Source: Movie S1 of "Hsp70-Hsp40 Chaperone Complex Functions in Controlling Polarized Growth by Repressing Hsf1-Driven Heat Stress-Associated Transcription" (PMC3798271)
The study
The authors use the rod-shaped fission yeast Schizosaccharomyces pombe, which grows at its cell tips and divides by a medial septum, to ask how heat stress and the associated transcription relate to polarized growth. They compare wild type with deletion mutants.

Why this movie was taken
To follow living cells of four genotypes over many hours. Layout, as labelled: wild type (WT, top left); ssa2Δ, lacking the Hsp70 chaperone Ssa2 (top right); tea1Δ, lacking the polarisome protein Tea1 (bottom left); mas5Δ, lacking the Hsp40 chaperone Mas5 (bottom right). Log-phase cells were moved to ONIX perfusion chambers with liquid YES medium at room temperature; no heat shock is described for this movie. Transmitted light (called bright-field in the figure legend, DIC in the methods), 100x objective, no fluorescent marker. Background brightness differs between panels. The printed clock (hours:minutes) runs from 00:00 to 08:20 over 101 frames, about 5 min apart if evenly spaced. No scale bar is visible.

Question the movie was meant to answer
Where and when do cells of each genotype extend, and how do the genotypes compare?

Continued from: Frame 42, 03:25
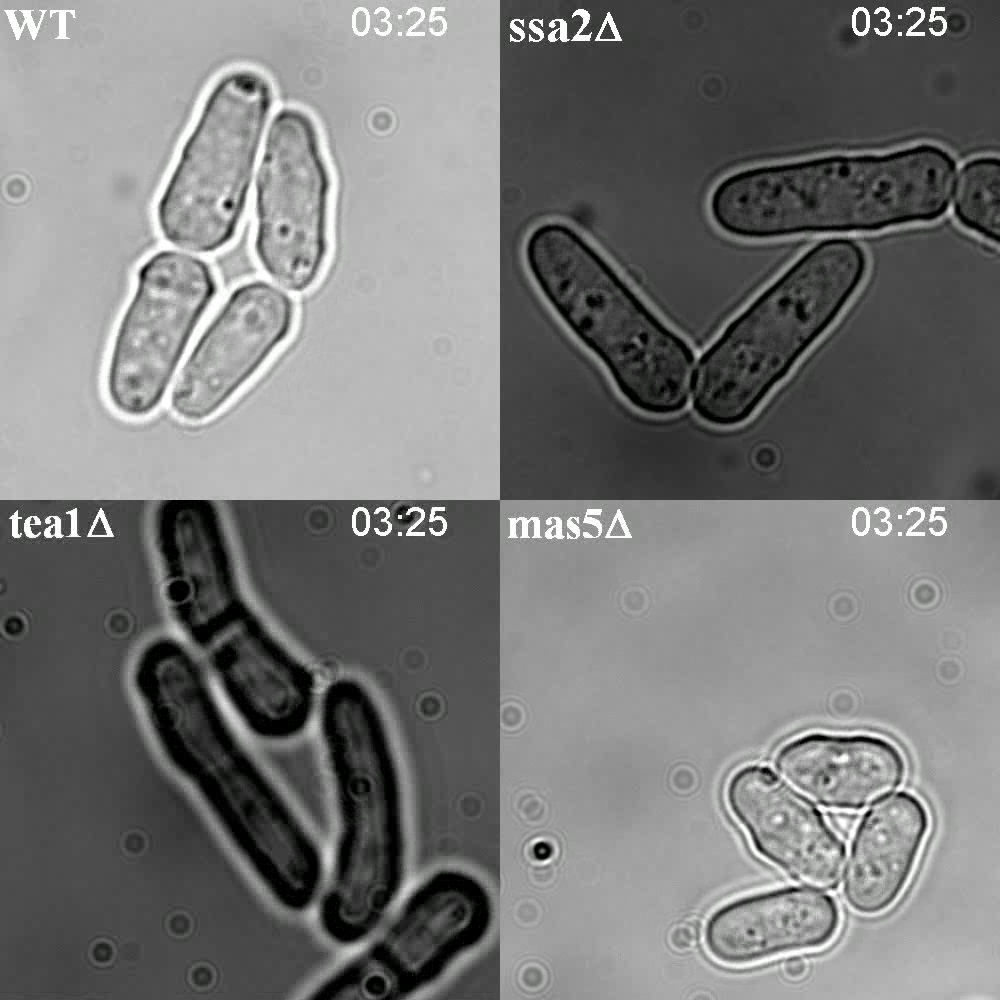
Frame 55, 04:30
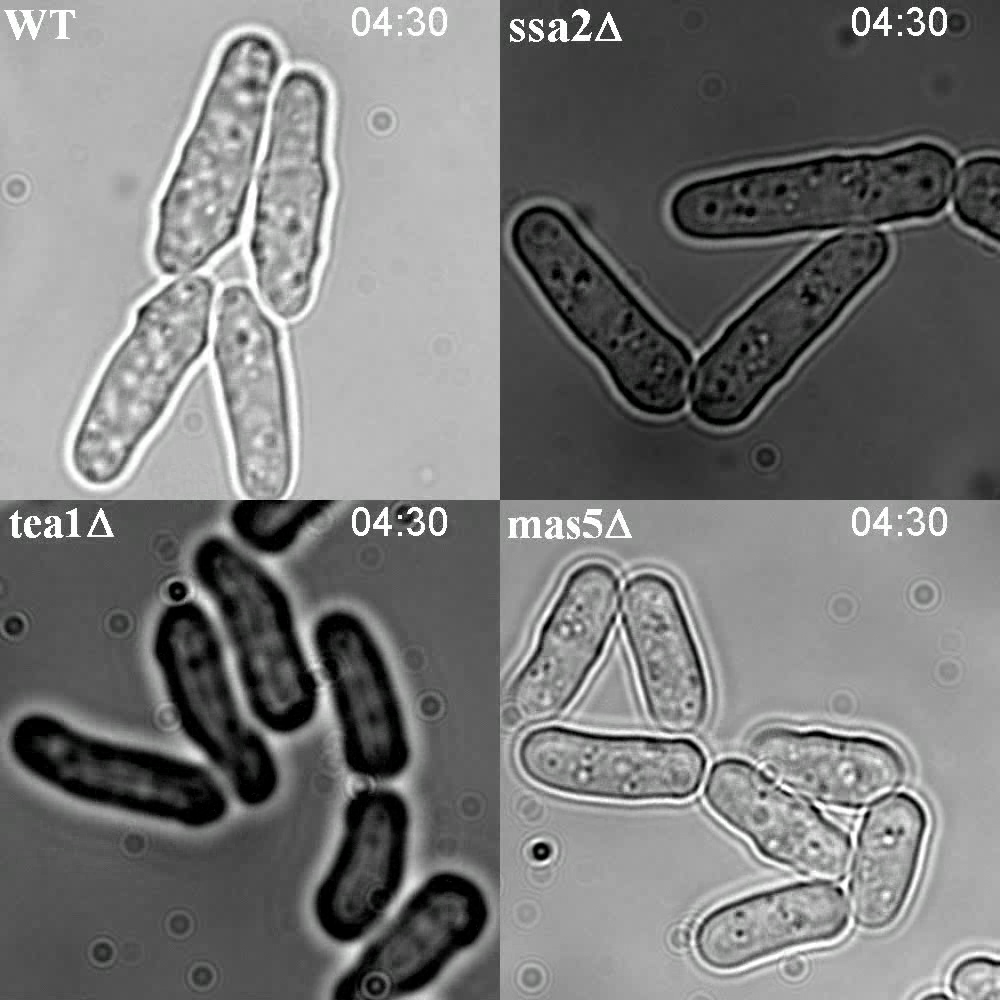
Wild-type cells are in their fastest growth phase so far: all four lengthen by roughly 35 to 45%, and tips at both ends of the upper pair advance, suggesting NETO, although some cells also shift or pivot. ssa2Δ cells gain only about 10 to 17%, at free tips while contact ends stay put, and still show no septum, so both growth and cycle seem slow. Resident mas5Δ cells extend by about 15 to 20%, slow rather than arrested, and mostly at one tip: the upper cell's opposite end and the right-hand cell's contact end hold still. The upper cell grows at the end that had hardly advanced in its mother, unlike the tea1Δ pattern. The extra mas5Δ cells drifted in from outside, so they are not new daughters.

tea1Δ cells mostly divide. The bent cell splits by 03:35; the long cell, septated by 03:30, separates by 03:50 and one daughter swings past 90°, which is rotation rather than growth. Another, septated by 03:50, has split by 04:05. One daughter from each of the first two divisions then extends from its septum-derived end while its old end holds still, again fitting a previously inactive old end staying inactive without Tea1.

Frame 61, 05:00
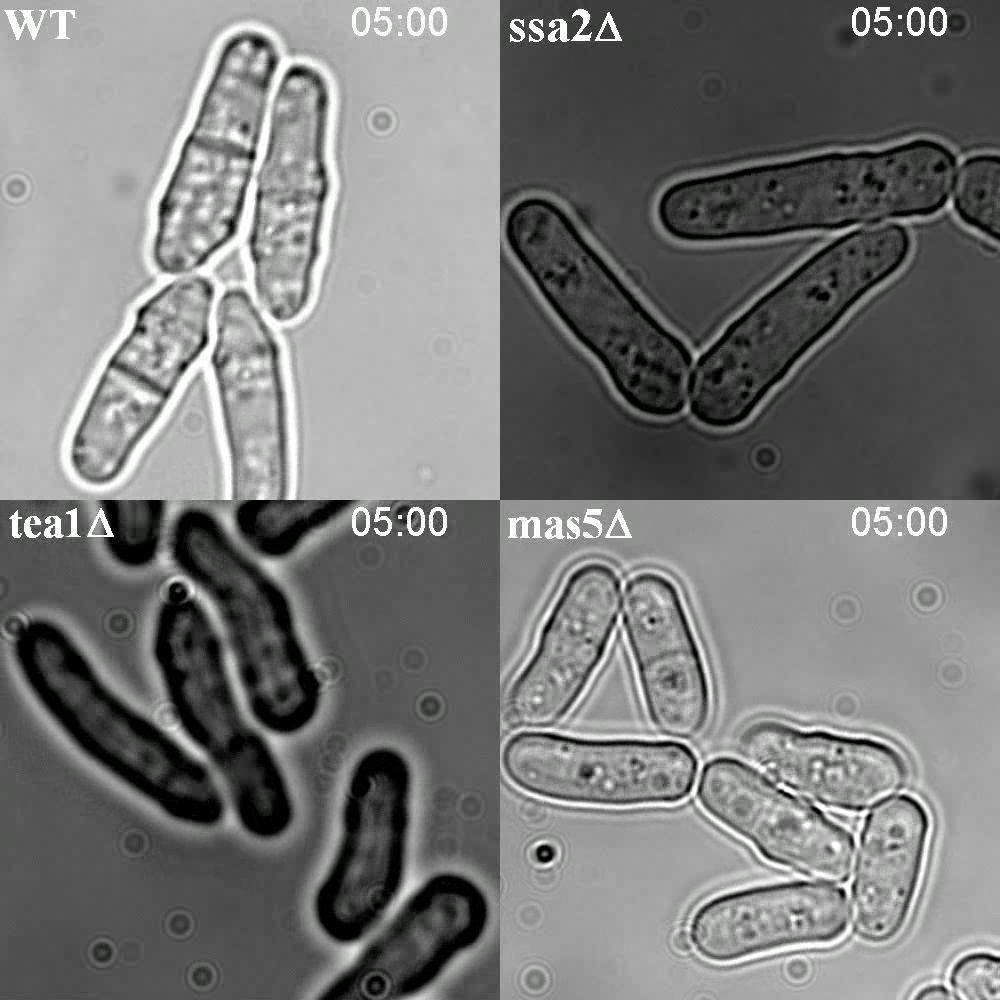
Wild-type cells switch from extension to division. A septum is faint in the left-hand upper cell at 04:45 and in the left-hand lower cell by 04:50; both are distinct by 05:00, while their lengths stay nearly constant, as expected when secretion shifts from the tips to the division site. Their mother's septum appeared about 2.5 h earlier. A faint mid-cell line in the right-hand upper cell may be another septum, but its sister below shows none in the part within view.

tea1Δ cells keep extending from one end. The lower daughter advances steadily at its septum-derived end, lengthening by about a quarter, while its old end stays put. Its sister is nudged away, pivots by 04:40 and leaves by 04:45, probably carried by flow, so removing the neighbour does not reset polarity. The left cell lengthens at its free tip while also turning.

ssa2Δ free tips gain about 4 to 8%, still without septa after five hours, reinforcing a slow cycle. One short mas5Δ cell now shows a septum, while others extend modestly, again fitting division at small size.

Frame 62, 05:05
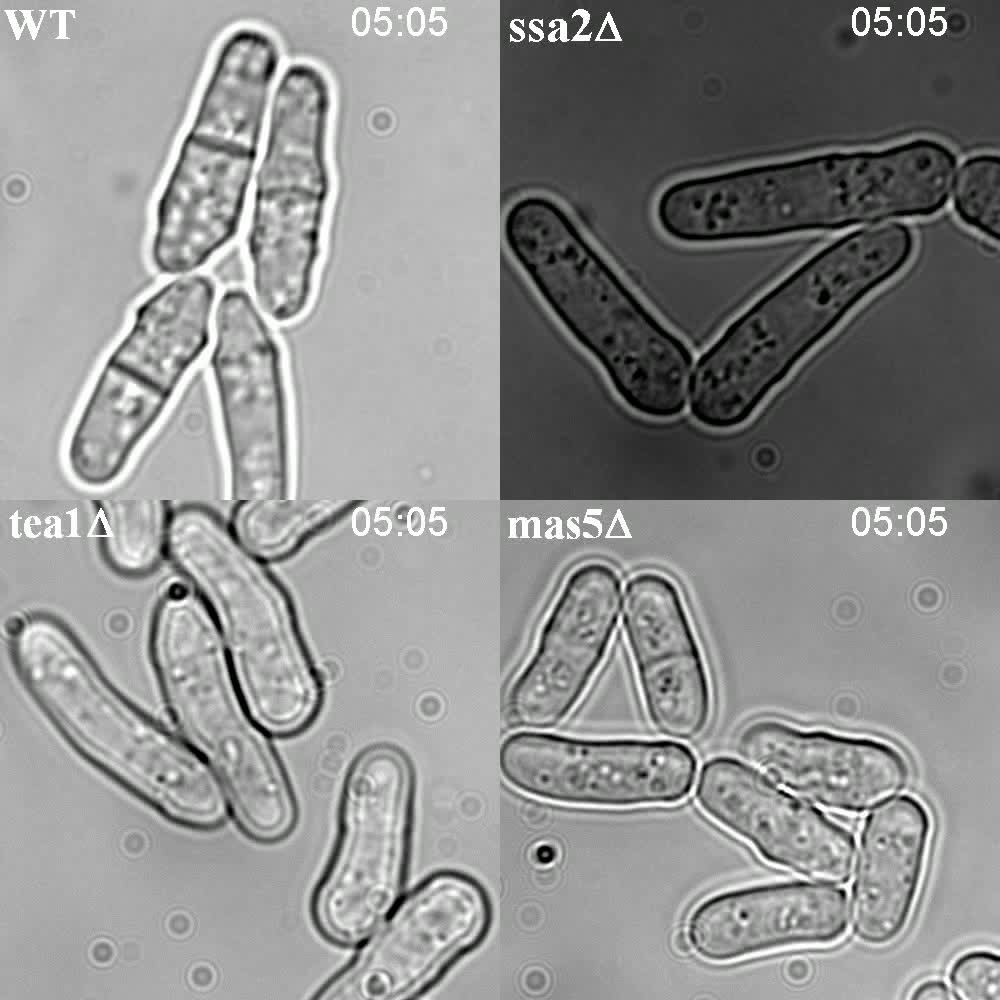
Wild-type cells continue their near-synchronous division. The right-hand upper cell's faint mid-cell line is now a distinct septum, so it was indeed an early septum and three of the four cells are septated. Each septum lies close to mid-cell, and none shows a cleft, so the daughters have not begun to separate. In other work, Mid1 from the central nucleus, with Pom1 inhibition from the tips, positions the actomyosin ring, and glucan synthases then build the septum behind it. The near synchrony probably reflects shared recent ancestry, but it is not complete: the right-hand lower cell, sister of the upper one, has no septum in the part within view, although its lower tip has grown past the field edge.

The short mas5Δ cell keeps its septum, also without a cleft. ssa2Δ still has none, and its granules rearrange in cells of almost unchanged length.

tea1Δ refocused strongly, so its apparent widening is not growth. The dark notch in the middle cell at 05:00 disappears to show a continuous outline without a clear septum, arguing against division there.

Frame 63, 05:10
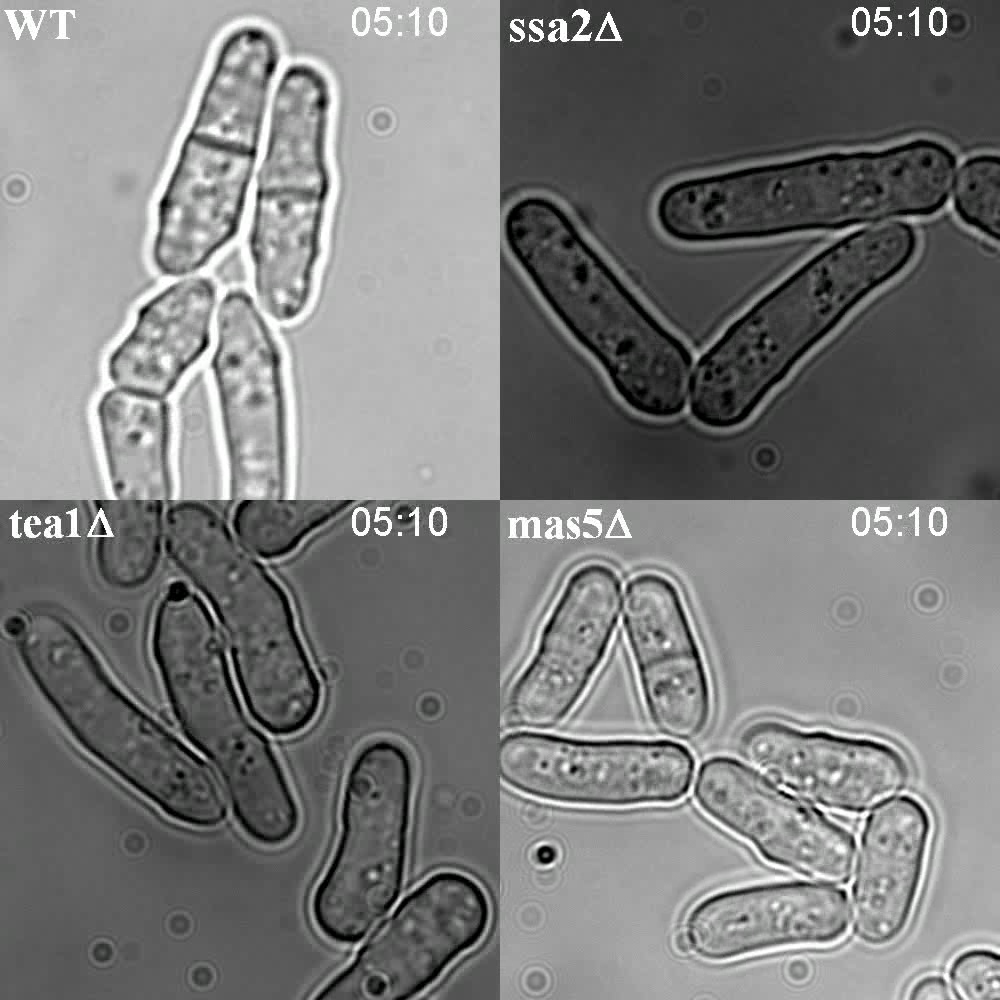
The lower-left wild-type cell has gone from a complete septum to daughter release within this interval. Its lower daughter pivots by roughly 30°, opening a notch on the outer side of the septum, while the two still touch across the division plane. The upper daughter stays in place, so the lower one's displacement is rotation rather than growth. Glucanase digestion has probably weakened one side of the septum edge first, letting turgor snap the new ends apart. This comes about 20 minutes after its septum appeared, within the range seen for tea1Δ, so losing Tea1 does not obviously alter separation timing here.

The two upper wild-type cells remain septated without a cleft, so their near synchrony is looser at separation. The mas5Δ septum also holds, and a faint transverse line in the neighbouring cell may be another septum. ssa2Δ shows no septum or clear extension. The tea1Δ change is mainly focus and brightness; the middle cell still lacks a septum.

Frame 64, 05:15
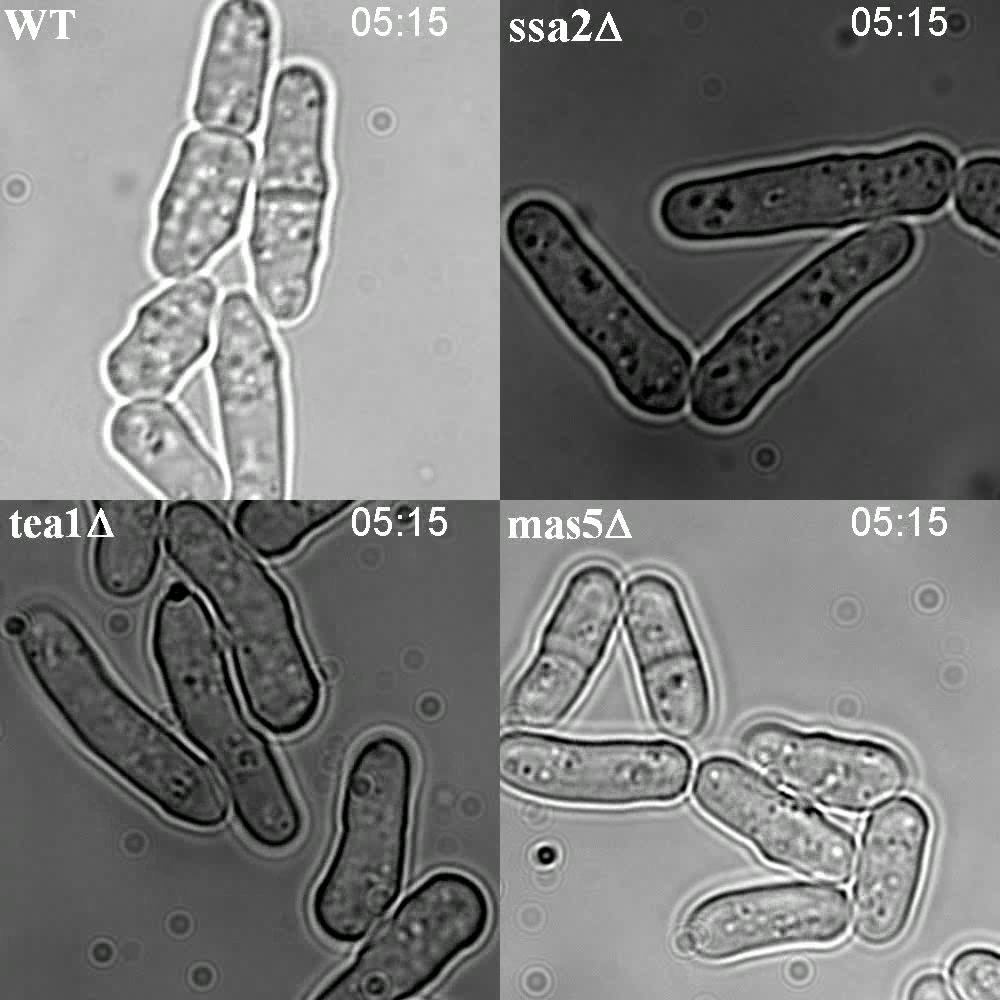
The wild-type cluster continues releasing daughters. In the upper-left cell, the septum becomes a constriction with notches on both sides and two rounded new ends, about 30 minutes after a faint septum appeared. Its upper daughter moves outward and turns slightly, probably because turgor bulges both freed poles against each other once the septum edge gives way. That outward step is displacement plus end rounding, not old-end growth. The more even cleft contrasts with the one-sided hinge of the lower pair, whose lower daughter has now pivoted roughly another 35 to 40° until it meets the neighbouring cell. The right-hand upper cell keeps an intact septum, so separation times remain staggered.

In mas5Δ, the neighbour's faint transverse line is now distinct, confirming a second septum in a short cell; neither has a cleft. ssa2Δ still shows no septum or clear extension. A few tea1Δ tips sit slightly farther out, compatible with growth but close to focus error.

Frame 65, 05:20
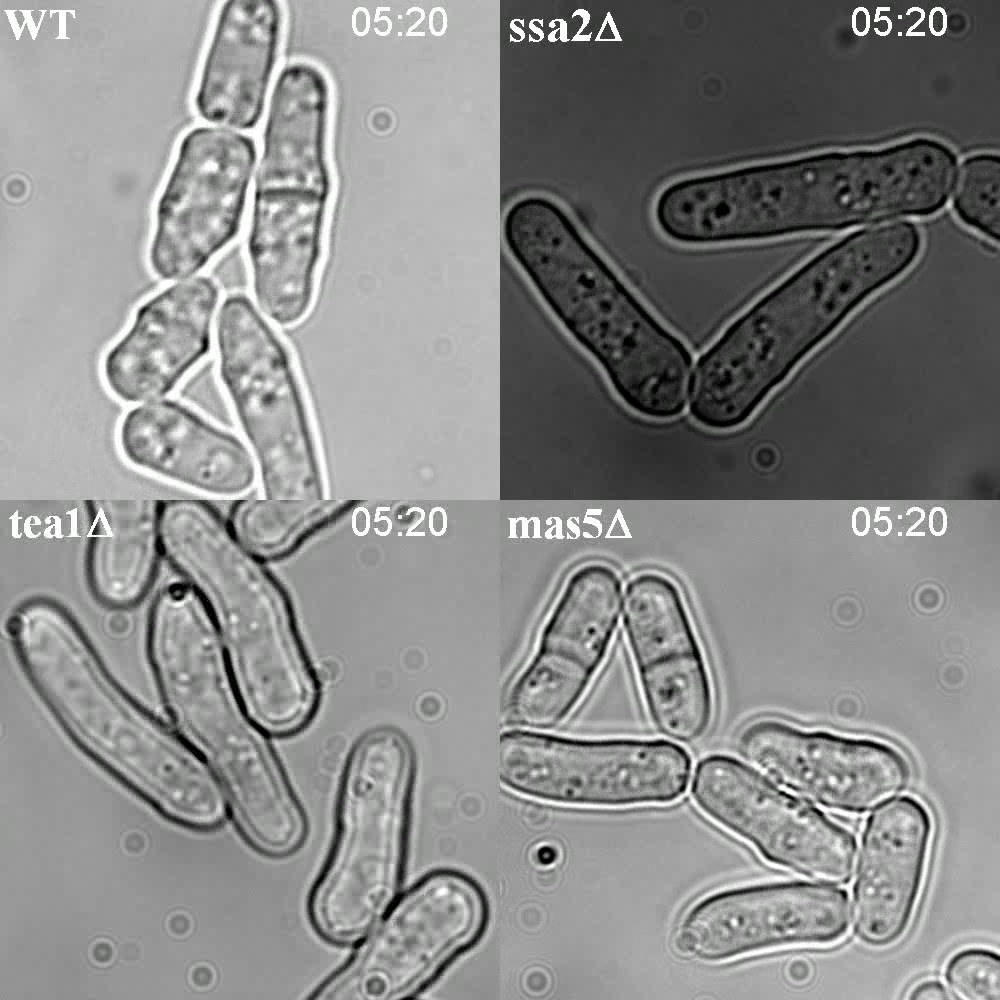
The released lower wild-type daughter keeps pivoting around its contact with its sister after meeting the neighbouring cell. It swings roughly another 25 to 30°, and that neighbour tilts the same way by about 10° while its upper end stays nearly in place. The daughter probably pushes it aside as turgor rounds the new ends and relaxes the hinge, although drift of the neighbour could also have made room. Either way, this is passive displacement, not tip growth. In the upper-left pair the cleft persists and the upper daughter shifts slightly outward, so separation advances there too. The right-hand upper cell's septum is still intact, about 20 minutes after its faint line appeared, still within the range seen for other cells.

Both mas5Δ septa remain uncleft, and ssa2Δ shows neither a septum nor clear extension, only rearranged granules. In tea1Δ, a strong focus change alters the outlines and hides any growth this small; the middle cell still shows no septum.

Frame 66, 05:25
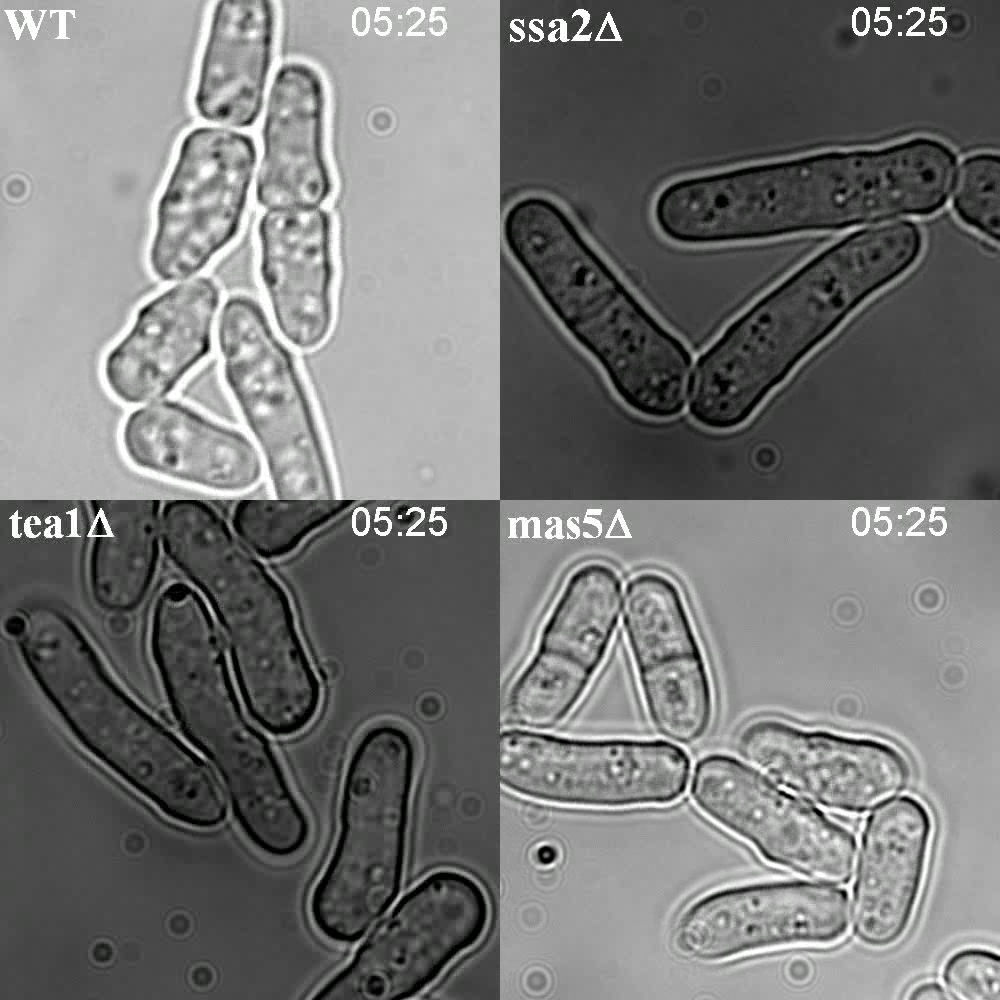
The last septated wild-type cell now releases its daughters, about 25 minutes after its faint septum line appeared. The flat septum has become a notched constriction between two rounded poles, and the lower daughter is pushed outward almost along the axis while the upper daughter's far tip holds still. Both daughters look longer, mostly because turgor probably bulges their freed new ends as the septum edge is digested; this is not renewed old-end growth. Below, the pivoting daughter and the neighbour it touches shift slightly further in the same direction.

In ssa2Δ, the left cell shows a faint transverse line close to mid-cell, with granules on either side. It is probably an early septum, the first new one seen here in over five hours, although aligned granules could mimic it. Its contacting partner, the presumed sister, has no septum. If confirmed, ssa2Δ cycles slowly rather than being arrested.

Both mas5Δ septa remain uncleft. tea1Δ changes mainly in focus and brightness, and its middle cell still lacks a septum.

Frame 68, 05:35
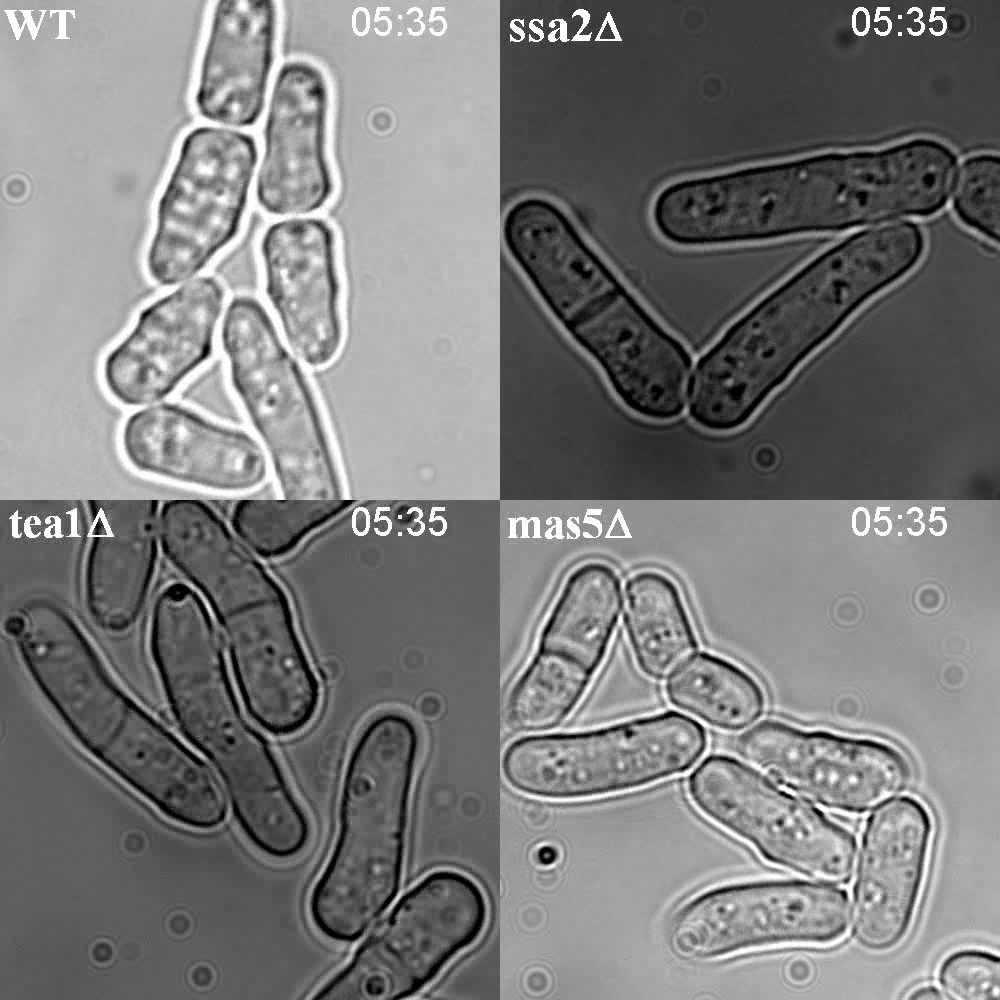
Division is now under way in all three mutants. Two long tea1Δ cells have built septa, both detectable by 05:30 and clear by 05:35, and the cell at the lower panel edge shows one by 05:35. The two long cells' septa lie roughly mid-cell as far as the visible outlines allow, so one-ended growth without Tea1 still leads to medial division here. The middle cell has only a short, faint line near its lower tip, possibly an old wall scar rather than a septum. The unseptated right-hand cell advances its upper tip by about 5% of its length while its lower end holds still, again one-ended growth.

The ssa2Δ line has sharpened into a complete septum, confirming that this strain cycles slowly rather than being arrested.

One mas5Δ cell splits by 05:30, and its small lower daughter has swung about 60° by 05:35. The cell below shifts and tilts, probably pushed; this is displacement, not growth. The other mas5Δ septum is still uncleft. In wild type, the last lower daughter moves further out as the cleft widens.

